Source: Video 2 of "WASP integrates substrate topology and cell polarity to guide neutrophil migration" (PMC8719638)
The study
The authors use HL-60 cells, a human neutrophil-like line differentiated with DMSO, to film where WASP, which promotes branched actin assembly, is found in moving cells, and to test what it does in migration.

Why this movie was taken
WASP's relative N-WASP has been implicated in clathrin-mediated endocytosis, so the authors filmed WASP together with an endocytic marker. Both proteins are tagged at their own genes in the same cell: WASP with mNeonGreen2 (green) and clathrin light chain A with TagRFP-T (magenta). No gene is knocked out. Three panels show the same field: WASP (left), clathrin (middle), merge (right). TIRF microscopy shows only the ventral surface, near the coverslip; cells were most likely under agarose, at room temperature. The clock (min:s) runs from 00:00 to 02:50 over 18 frames, about 10 s apart. Scale bar 5 µm.

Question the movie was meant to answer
Where are WASP and clathrin on the ventral surface of a migrating cell, relative to each other and to the cell's front and rear, and does this change over time?

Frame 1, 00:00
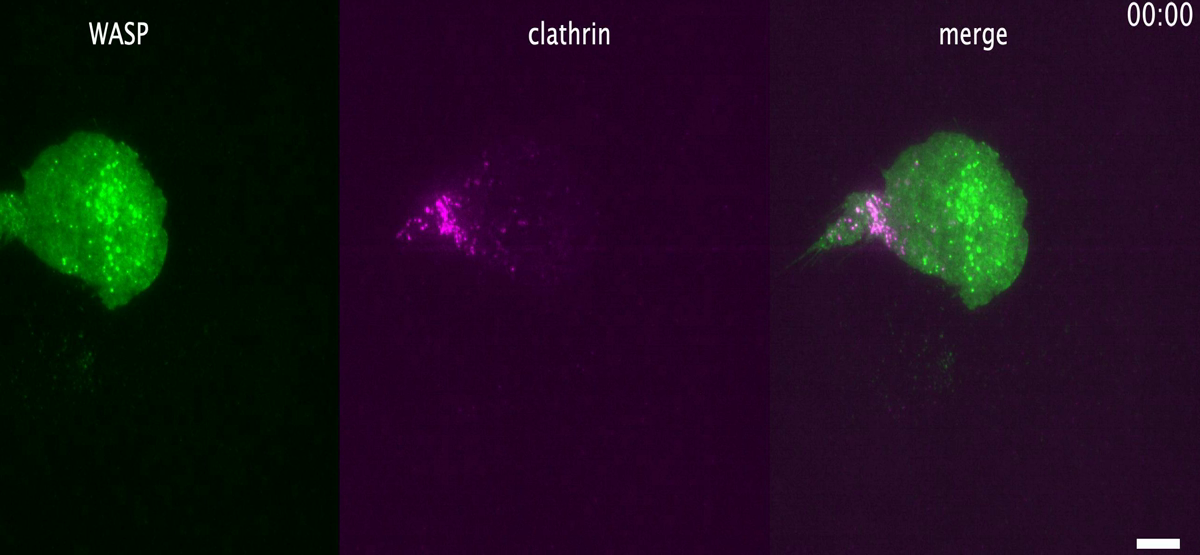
This neutrophil-like cell is already polarized on its ventral surface, with a broad, fan-shaped front and a narrow tail ending in thin, fibre-like extensions. This shape suggests that it crawls away from the tail, though one frame cannot show movement. In migrating neutrophils, Rac and Cdc42 signalling drives Arp2/3-branched actin at the front, while RhoA and myosin II contract the rear. WASP, opened by active Cdc42 and phosphoinositides, switches on Arp2/3. Clathrin light chain marks coated pits and other clathrin structures near the membrane. If WASP worked mainly in clathrin-mediated endocytosis, as proposed for N-WASP, the two should share puncta.

At this moment they occupy largely different regions. WASP forms dozens of bright puncta over a diffuse pool, densest in a band across the front half, set a few micrometres behind the leading edge rather than lining it. Clathrin is concentrated where the body narrows into the tail and is sparse beneath the front. The tail also carries fainter WASP signal, and the merge shows overlap at the neck, so the separation is not absolute. The front WASP puncta therefore probably mark sites other than coated pits, perhaps membrane deformations that recruit WASP; later frames will test whether this front–rear division persists as the cell moves.

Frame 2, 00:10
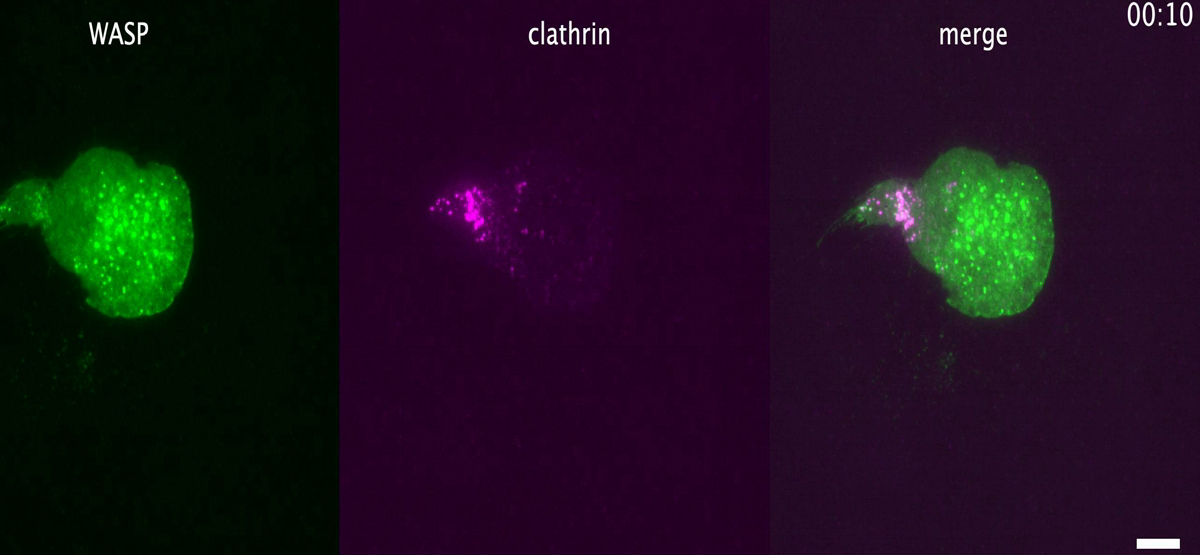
The cell is crawling, and its front and rear advance together. The leading edge gains roughly 3 µm in 10 s, and the clathrin-rich neck is carried forward about as far, while faint spots outside the cell stay put, so this is migration rather than stage drift. This confirms the polarity inferred earlier. The front also broadens and smooths on its leading side as one flank draws in, probably through locally uneven protrusion and retraction.

WASP puncta now fill a wider zone that extends forward into what had been a sparsely dotted front margin, while its rear limit barely shifts. More than half of the earlier puncta lie in the same place on the substrate, far more than chance would give, so the cell slides over them and new puncta assemble just behind the advancing edge. Larger puncta still sit mostly inside the edge.

Clathrin behaves differently: its cluster moves with the neck instead of staying on the substrate. It does not increase with the new front puncta, which argues against most of them being coated pits. Some WASP still overlaps clathrin at the rear.

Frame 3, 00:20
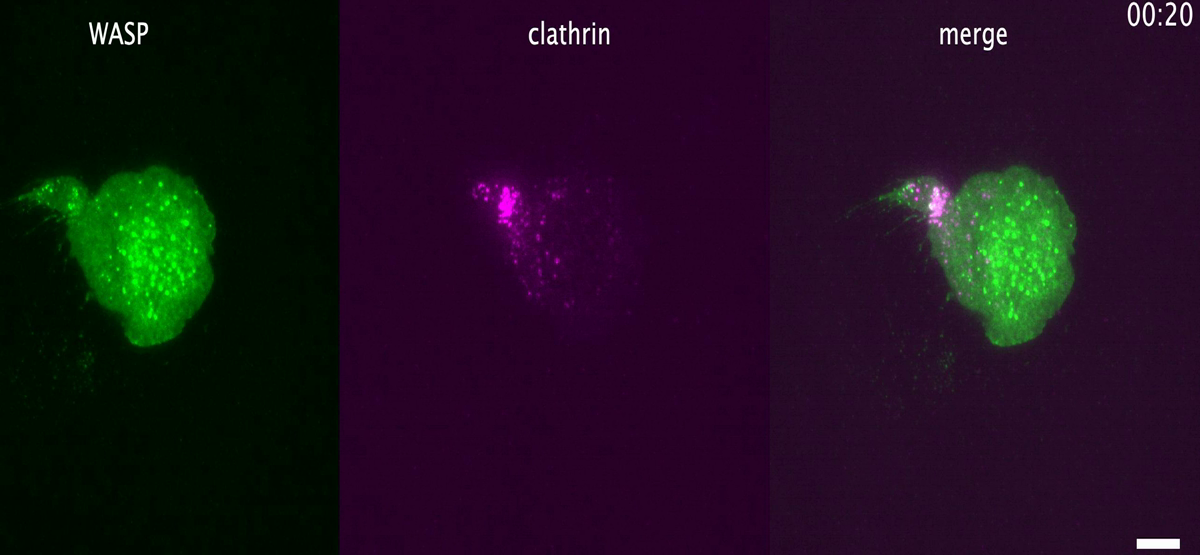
The cell keeps crawling but bends its path. A blunt lobe pushes about 3 µm beyond the previous margin on one flank, the main front gains somewhat less, and the opposite flank draws in. The neck moves forward about 4 µm, leaving thin retraction fibres along the trailing margin. Rear contraction, probably driven by myosin II, therefore keeps pace with protrusion.

The WASP field moves with the front. Unlike in the previous interval, its rear limit also advances, by roughly 2 to 3 µm. Most puncta that persist keep their place on the substrate, so the field moves because puncta are lost at the back as others form ahead, not because they are carried along. The new lobe's tip has few puncta, so protrusion seems to precede their assembly there.

Clathrin remains brightest at the neck, but more distinct puncta now occupy the rear half of the body, perhaps newly assembled or newly within TIRF range. They lie mostly behind the dense WASP zone, supporting front–rear separation. WASP puncta in the tail and overlap at the neck still make it incomplete.

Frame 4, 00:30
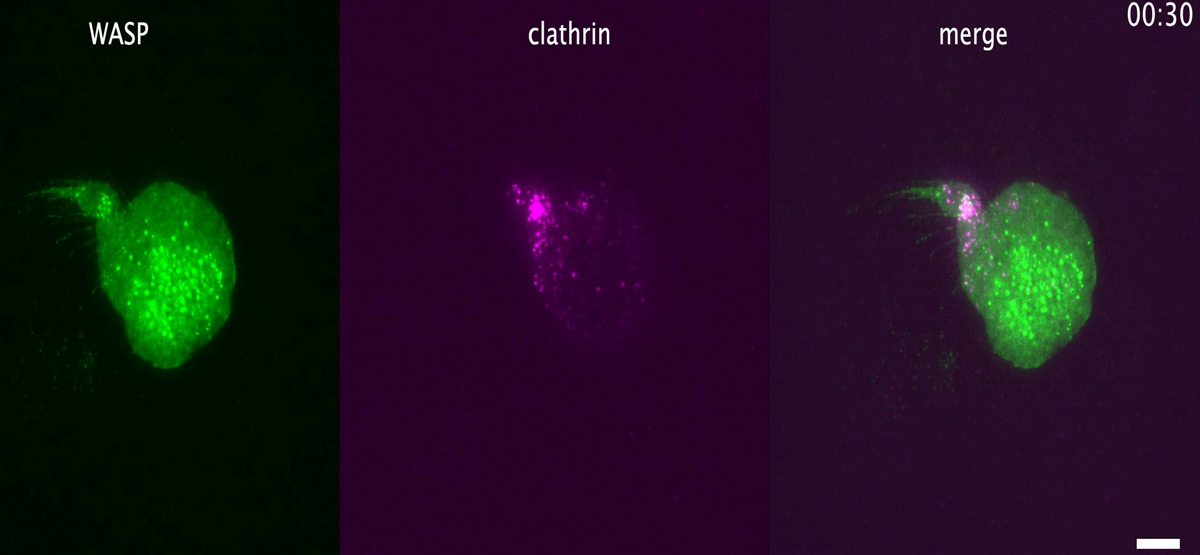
The cell turns toward the lobe that appeared at 00:20. The lobe and the adjoining front each gain about 2.5 µm, while the flank opposite the lobe withdraws by about 2 µm. The neck comes forward nearly 4 µm, leaving more WASP-spotted retraction fibres along the trailing side.

WASP reorganizes with the turn. Bright puncta and a stronger diffuse signal now fill the lobe's base, almost to where its tip was 10 s ago, while the withdrawing flank has few left. The new tip is still sparse, supporting protrusion first and WASP assembly a few micrometres behind. Puncta that persist keep their substrate positions, so the shift comes from assembly in the lobe and loss on the opposite flank rather than transport. The local polarity signal, perhaps active Cdc42, has probably shifted toward the lobe.

Clathrin stays concentrated at the neck, with puncta along the trailing side. A few distinct ones now lie within the dense WASP zone, without obvious overlap in the merge, and they are too few to account for the dozens of WASP puncta there.

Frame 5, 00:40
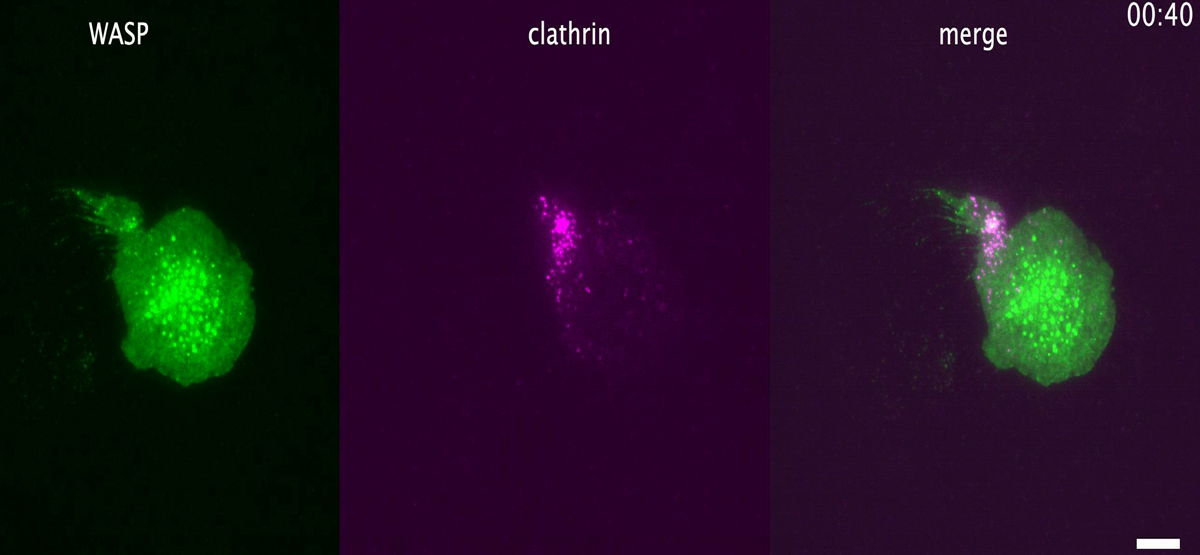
The cell's lobe is merging into one broad front, which gains about 2 µm at the adjoining margin and less where the lobe's tip was. The opposite flank and the neck come forward 3 to 4 µm. A small bulge at the trailing side of the former lobe stands out mainly because the margin behind it withdraws. The lobe itself was brief, but the whole body has swung toward its side, so it helped to turn the cell before it disappeared.

The dense WASP zone now sits more centrally and its core brightens, inside a margin poor in bright puncta. About two thirds of the puncta lie where similar ones were 10 s ago, both along the adjoining front and toward the former lobe. They therefore stay fixed relative to the substrate while the membrane passes over them, as expected of structures coupled to the substrate.

Clathrin remains concentrated at the neck and moves with it, and its few distinct puncta in the WASP zone have mostly faded. A small WASP cluster still overlaps clathrin at the neck and travels with it, unlike the front puncta, so some rear WASP may be clathrin-associated.

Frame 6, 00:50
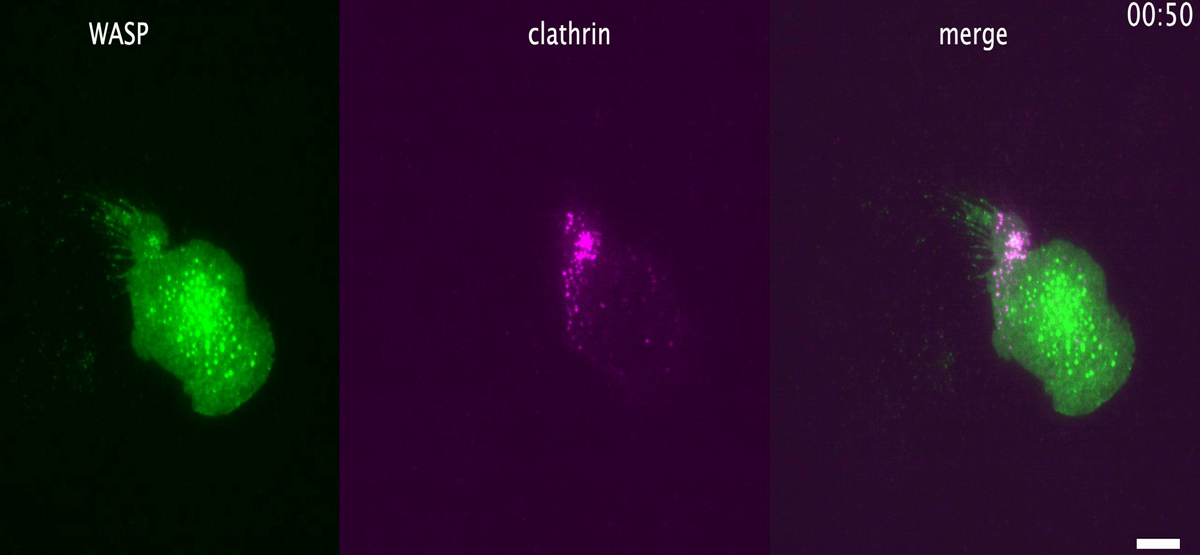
The cell focuses its protrusion into a narrower front beside the former lobe, but its overall heading scarcely changes. One sector of the front gains about 3 to 4 µm, while the former lobe stalls and a notch separates it from the new tip. The opposite flank draws in, and the neck advances about 3 µm, stretching a fan of WASP-spotted retraction fibres from the tail. The broad front at 00:40 was therefore brief; local Rac-driven actin assembly may now be favouring this sector.

The WASP field elongates toward the new front, and its forward limit advances about 3 µm. Its central core stays crowded and bright, while puncta near the former lobe thin out, suggesting turnover there. About half of the puncta keep their substrate positions, so the elongation comes mainly from new puncta ahead. The tip itself remains almost free of bright puncta for about 3 to 4 µm, again consistent with assembly behind protrusion.

Clathrin remains bright at the neck, with a row of puncta along the trailing margin. The WASP cluster there still overlaps it and travels with it, whereas the few faint clathrin spots farther forward do not match the dense WASP pattern.

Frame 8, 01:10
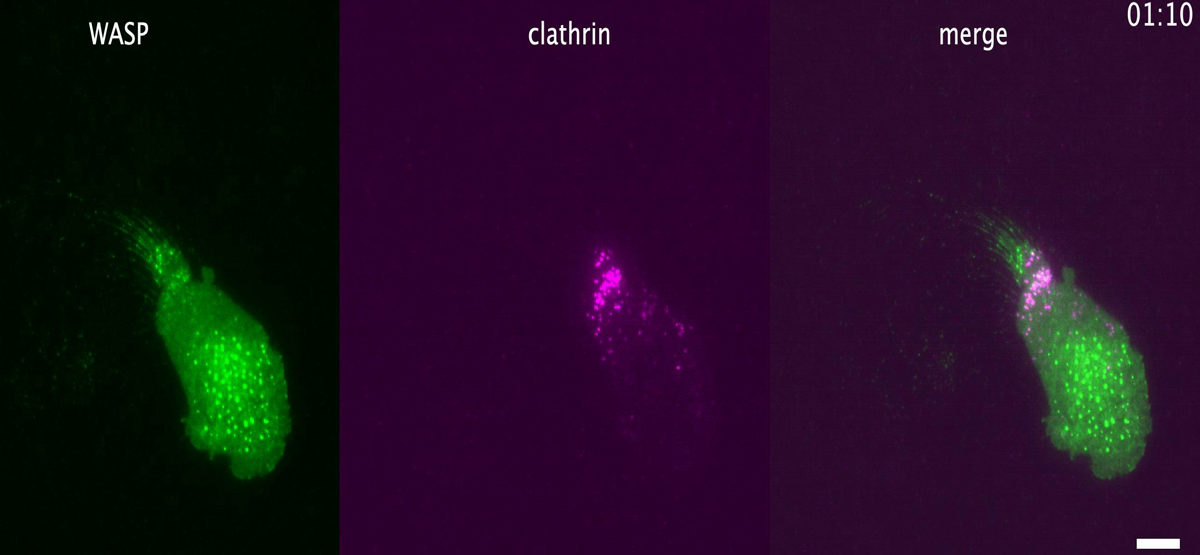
The cell commits to the front chosen at 00:50 and becomes elongated. Its tip gains about 8 µm in 20 s at a fairly steady rate, while the neck advances about 5 µm and the broad flanks draw in. Protrusion is therefore outpacing rear retraction, and the tail fibres are gathered into a tighter bundle. A small, puncta-free stub beside the neck is probably membrane left as that flank narrows.

The WASP field shifts with the front in two phases. First its crowded core breaks up into separate puncta while both limits move forward, the front limit somewhat more. Then the rear third loses about half of its puncta as many more appear ahead, and the total rises by about a third. Persisting puncta again hold their place on the substrate, which favours assembly near the front and loss behind over transport of a fixed set. The newest tip lobe still lacks bright puncta.

Clathrin stays concentrated at the neck, with several puncta along one rear flank, mostly behind the WASP zone. More distinct WASP puncta now appear in the tail. Some overlap clathrin, but others lie behind its cluster, so not all rear WASP is clathrin-associated.

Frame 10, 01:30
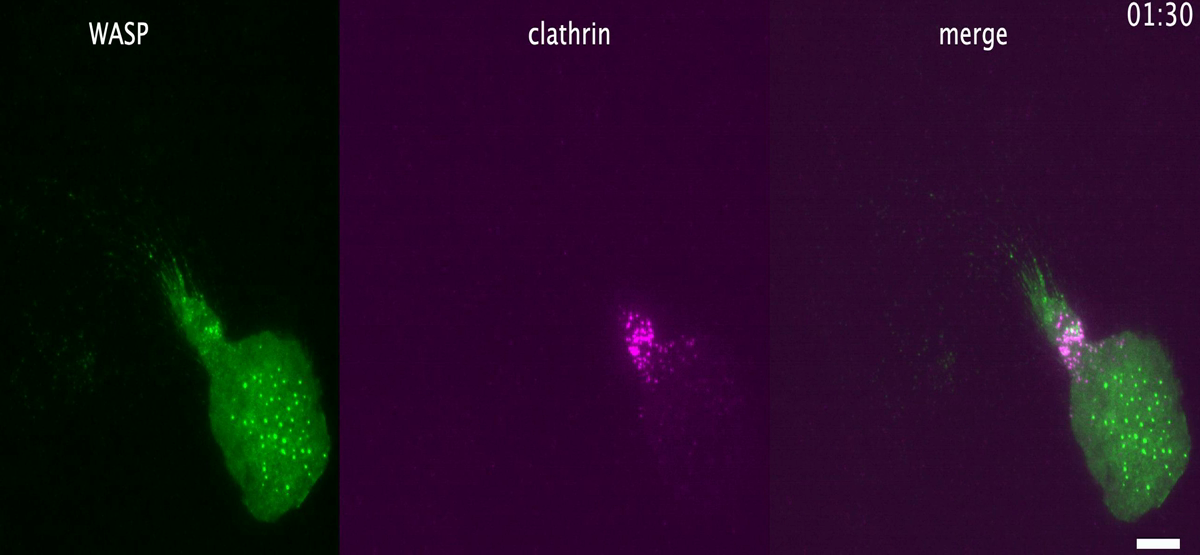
The rear now catches up with the front. The clathrin-rich neck advances at a steady 3 to 4 µm per 10 s, while the tip gains about 2 µm and then speeds up to a similar rate. The body shortens and rounds as one flank spreads and the other withdraws, which swings its heading partly back. The stub beside the neck is gone within 10 s, probably retracted, and the tail narrows sharply behind the body, consistent with strong rear contraction.

The WASP field thins by about a third in its number of distinct puncta, but the brightest ones remain. The crowded centre disperses first, and the rear 5 µm or so of the body is almost clear of puncta. Diffuse WASP persists there, so lost membrane contact is an unlikely cause; disassembly probably outpaces new assembly. New puncta keep appearing ahead, 2 to 4 µm behind the tip, while about half of the older ones hold their substrate positions.

Clathrin compacts at the neck, with small puncta along the body's adjoining rear margin and almost none among the front WASP puncta. The WASP cluster overlapping clathrin there again travels with the neck.

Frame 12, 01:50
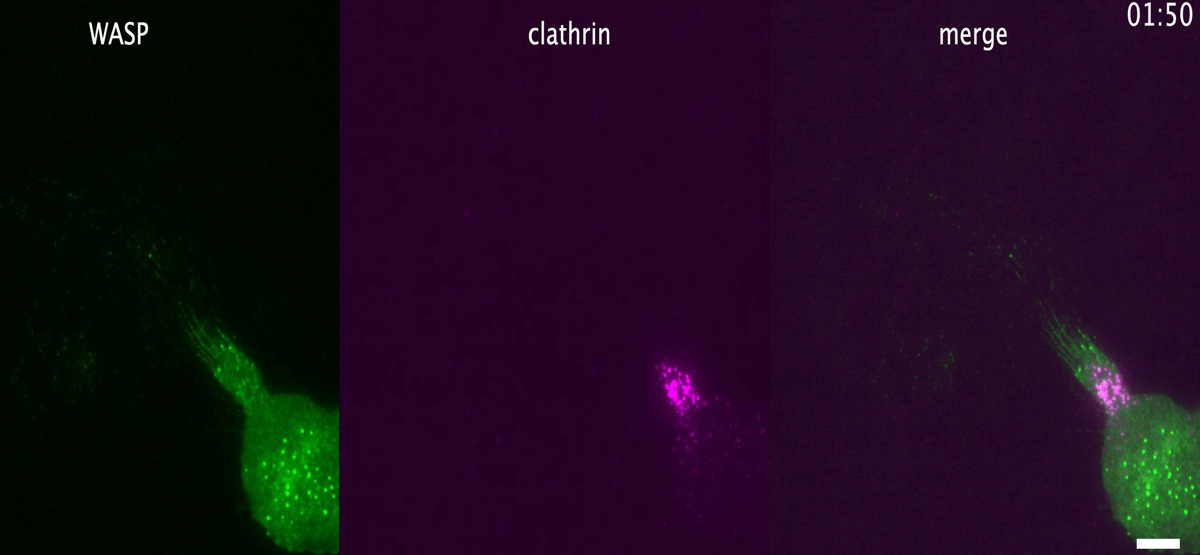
The cell keeps crawling with front and rear coupled. The clathrin-rich neck advances a steady 3 to 4 µm per 10 s, and the body's rear margin keeps pace. The tip and one flank leave the field by the end, so total WASP puncta can no longer be compared. In the tail, a WASP spot at the end of the fibres stays put as the fibres pull ahead, probably marking membrane still attached to the substrate.

The rear 4 µm or so of the body stays clear of bright WASP puncta even as its margin moves about 7 µm. More than half of the puncta, including one especially bright one, hold their substrate position while the body passes over them, the clearest sign yet of assembly ahead and loss behind rather than transport. Clathrin does the opposite: its whole cluster is carried forward with the neck, nearly keeping its arrangement.

The WASP cluster at the neck fades to faint puncta while clathrin there stays compact and bright. That weakens the idea of a stable clathrin–WASP association, although brief recruitment remains possible.

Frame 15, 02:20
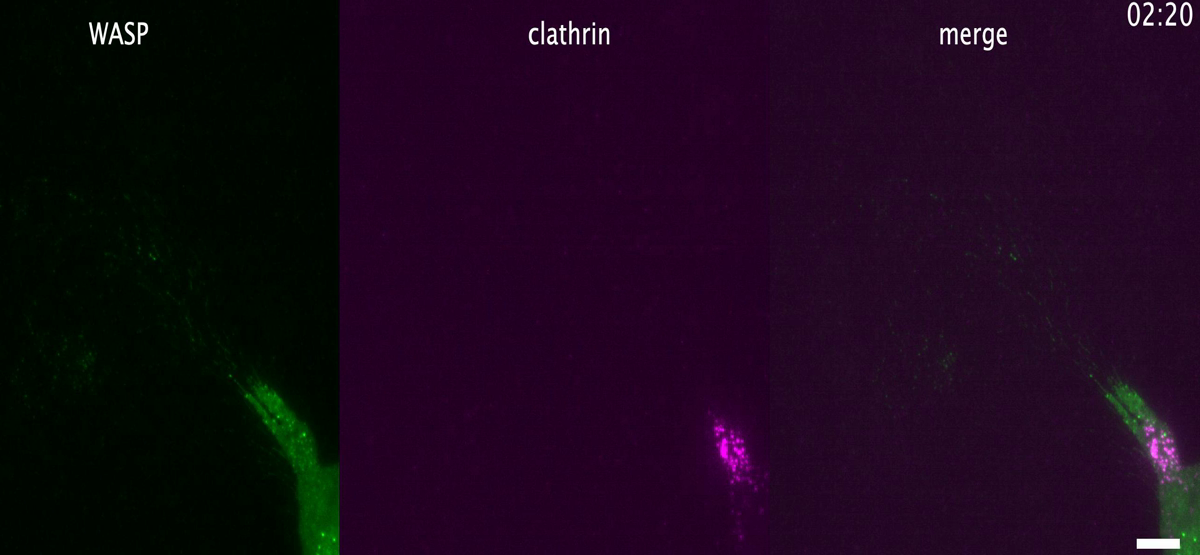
The cell keeps pulling its rear forward, but the pull slows. The neck advances about 4 µm in each of the first two 10 s steps, then only about 2 µm, and the clathrin cluster slows with it. The tail keeps its length of roughly 13 to 14 µm while its fibres gather into a tighter bundle, so neck and tail move as a unit, probably under myosin II contraction. One strand still trails to a bright WASP spot, and fainter WASP-marked remnants stay fixed on the substrate behind it; incomplete detachment could contribute to the slowing.

The visible rear of the body still lacks bright WASP puncta, which remain farther forward. With most of the body outside the field, their number and the front's behaviour cannot be judged.

Clathrin remains strongest at the neck, with a faint row of puncta extending forward. WASP puncta become distinct in the tail, many behind the clathrin cluster, again showing that rear WASP is not simply coated-pit WASP.

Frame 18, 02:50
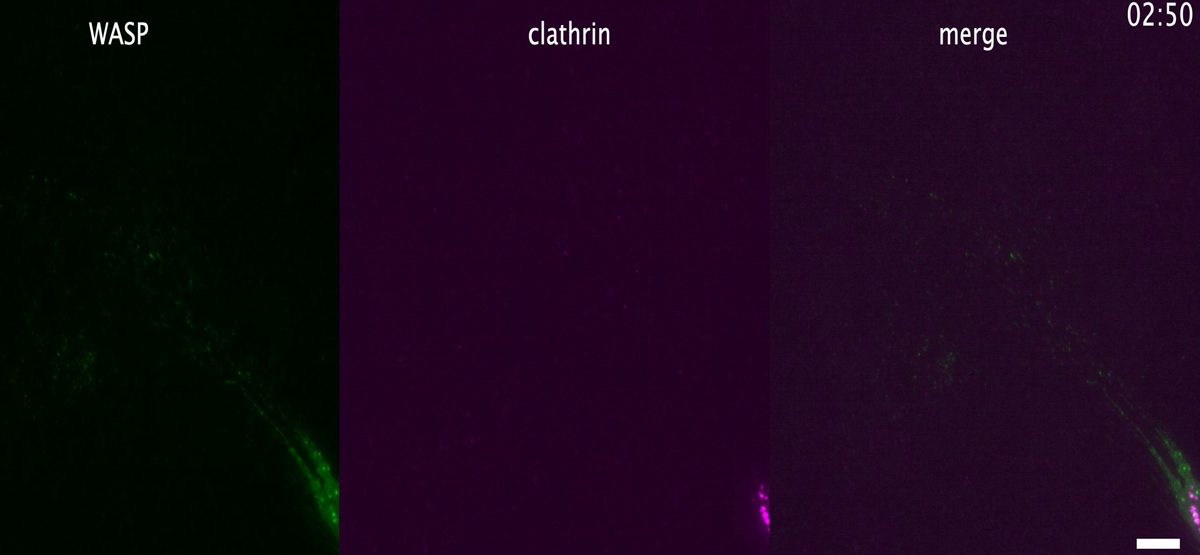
The cell keeps drawing its tail forward until only the tail and part of the neck's clathrin cluster remain in the field. The rear end of that cluster advances about 2.5 to 3.5 µm per 10 s, so the slowing noted at 02:20 was brief and any adhesive drag did not stall the rear, probably because myosin II contraction continues. The tail splits into two prongs and pays out longer, thin WASP-positive strands toward its former end, while fainter WASP spots along the path stay fixed. These are probably retraction fibres and membrane remnants still attached to the substrate, and their WASP need not be active.

WASP puncta in the tail extend several micrometres behind the clathrin cluster, and clathrin is not detected on the strands or remnants. Rear WASP thus still only partly overlaps clathrin.

While the front was visible, WASP puncta renewed behind the leading edge and clathrin stayed rearward. This argues against coated pits as the main site of front WASP, but does not exclude a rear endocytic role.

